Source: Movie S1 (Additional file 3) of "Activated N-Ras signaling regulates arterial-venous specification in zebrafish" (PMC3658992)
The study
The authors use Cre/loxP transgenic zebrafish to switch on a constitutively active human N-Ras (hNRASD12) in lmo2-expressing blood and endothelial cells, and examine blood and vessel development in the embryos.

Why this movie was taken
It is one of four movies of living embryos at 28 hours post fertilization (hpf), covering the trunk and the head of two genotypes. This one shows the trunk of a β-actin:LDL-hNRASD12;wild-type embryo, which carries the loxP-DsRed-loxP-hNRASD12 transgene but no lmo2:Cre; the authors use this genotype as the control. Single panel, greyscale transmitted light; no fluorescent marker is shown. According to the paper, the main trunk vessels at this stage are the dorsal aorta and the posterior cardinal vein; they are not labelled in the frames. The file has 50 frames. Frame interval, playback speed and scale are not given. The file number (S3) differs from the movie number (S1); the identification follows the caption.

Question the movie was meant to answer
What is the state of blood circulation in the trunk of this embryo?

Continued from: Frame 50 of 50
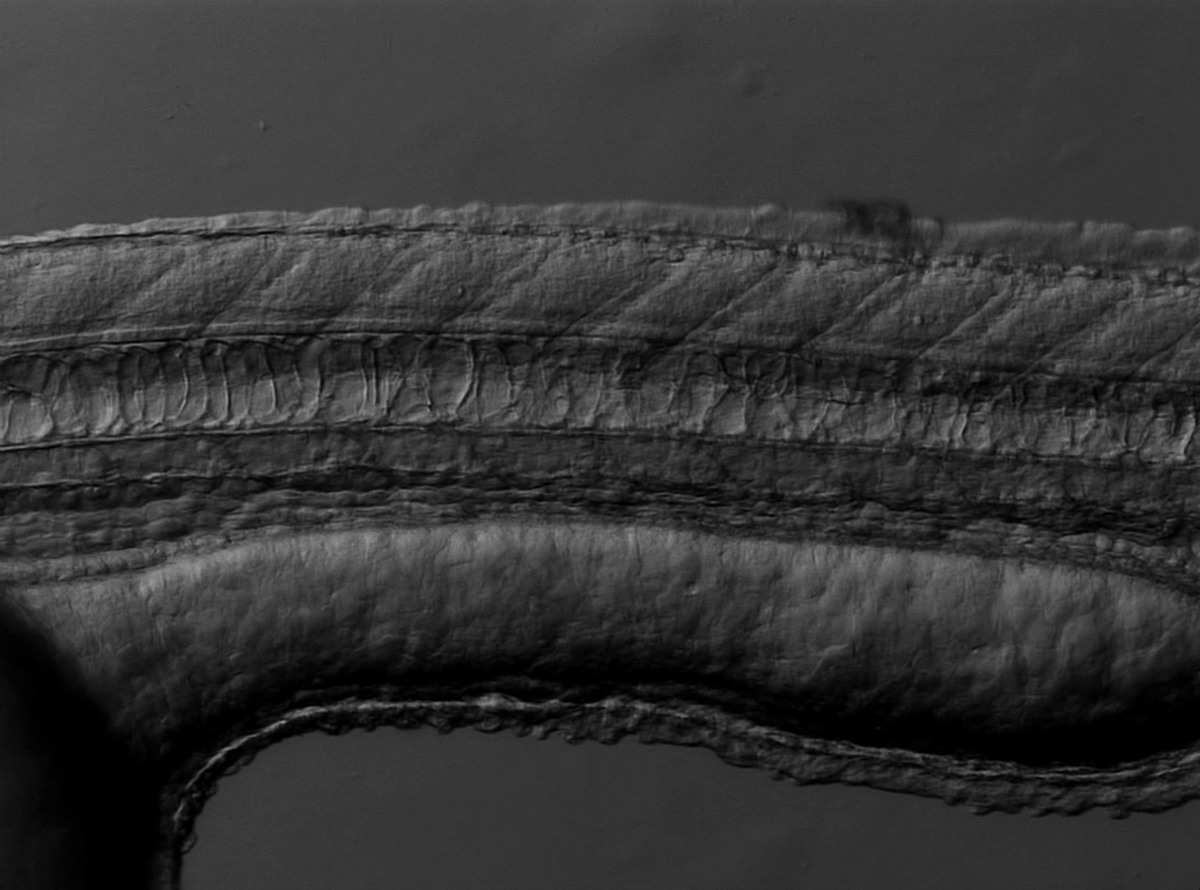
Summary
In wild-type zebrafish at 28 hpf, the heart drives primitive red cells tailward through the dorsal aorta, and the posterior cardinal vein returns them toward the heart. This embryo lacks Cre, so hNRASD12 should remain silent, and its trunk shows that normal loop at work. Its notochord vacuoles are inflated and its myotomes regular. Blood cells move in both axial vessels from the first frames to the last. Aortic cells advance tailward by about two and a half myotome lengths per frame. Venous cells near the yolk ball move headward by about half a myotome per frame, probably more slowly because the vein is wider there. From about frame 21 the aorta carries sparser or fainter cells at the same pace, while the vein stays busy. No plug, pooling or stoppage appears. The whole preparation drifts slowly and smoothly, together with specks outside the embryo, but this cannot produce opposite movements in neighbouring vessels.

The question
The movie answers the question: blood circulates through the trunk of this control, tailward in the aorta and headward in the vein. The clearest aortic evidence is a train of cells moving tailward across frames 5, 6 and 7, and a small group followed over frames 18 to 21. The clearest venous evidence is a probable single cell followed headward for about two myotome lengths over frames 23 to 28. Net passage without reversal argues against rocking with the heartbeat. The notochord, the tissue between the vessels and the strip against the yolk barely change, so the movement is confined to the vessels. In the companion movie of the trunk of an lmo2:Cre-carrying embryo at the same stage, rounded cells lie packed beneath the notochord and largely keep their arrangement between frames, with no such stream. The limits are that absolute speed is unknown without a frame interval and scale, the heart and tail loop are out of view, and direction is matched less firmly in some stretches, notably frames 36 to 43.

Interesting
Passing cells in the aorta become sparser or fainter after about frame 21, although their pace does not fall. At this age few red cells may have entered the stream, so they could arrive in bursts; alternatively, they may have left the focal plane. I am confident of the drop in visible cells but not of its cause; a gata1 reporter imaged at high speed through the whole depth of the aorta would count them.

Venous movement is strong near the yolk ball and again toward the tail, but weak over the middle of the yolk extension. The vein may be narrower there, or lie outside the focal plane or behind other tissue. I am confident of the difference and unsure of the reason; a kdrl reporter with optical sectioning would show the lumen.

A small round body between the aorta and vein persists throughout, in tissue that does not move with the blood. It could be a wall cell, a resident leukocyte or, less likely at this age, an early blood stem-cell precursor. I am confident it persists but not of its identity; kdrl, runx1 and macrophage reporters would distinguish these.

The trunk shows no obvious branched melanophores, although wild-type embryos usually have some pigment by 28 hpf. Pigment may have been suppressed, may be delayed, or may lie outside the focal plane. I am moderately sure of the absence in this plane, not of its cause; rearing records and untreated siblings imaged through depth would test it.

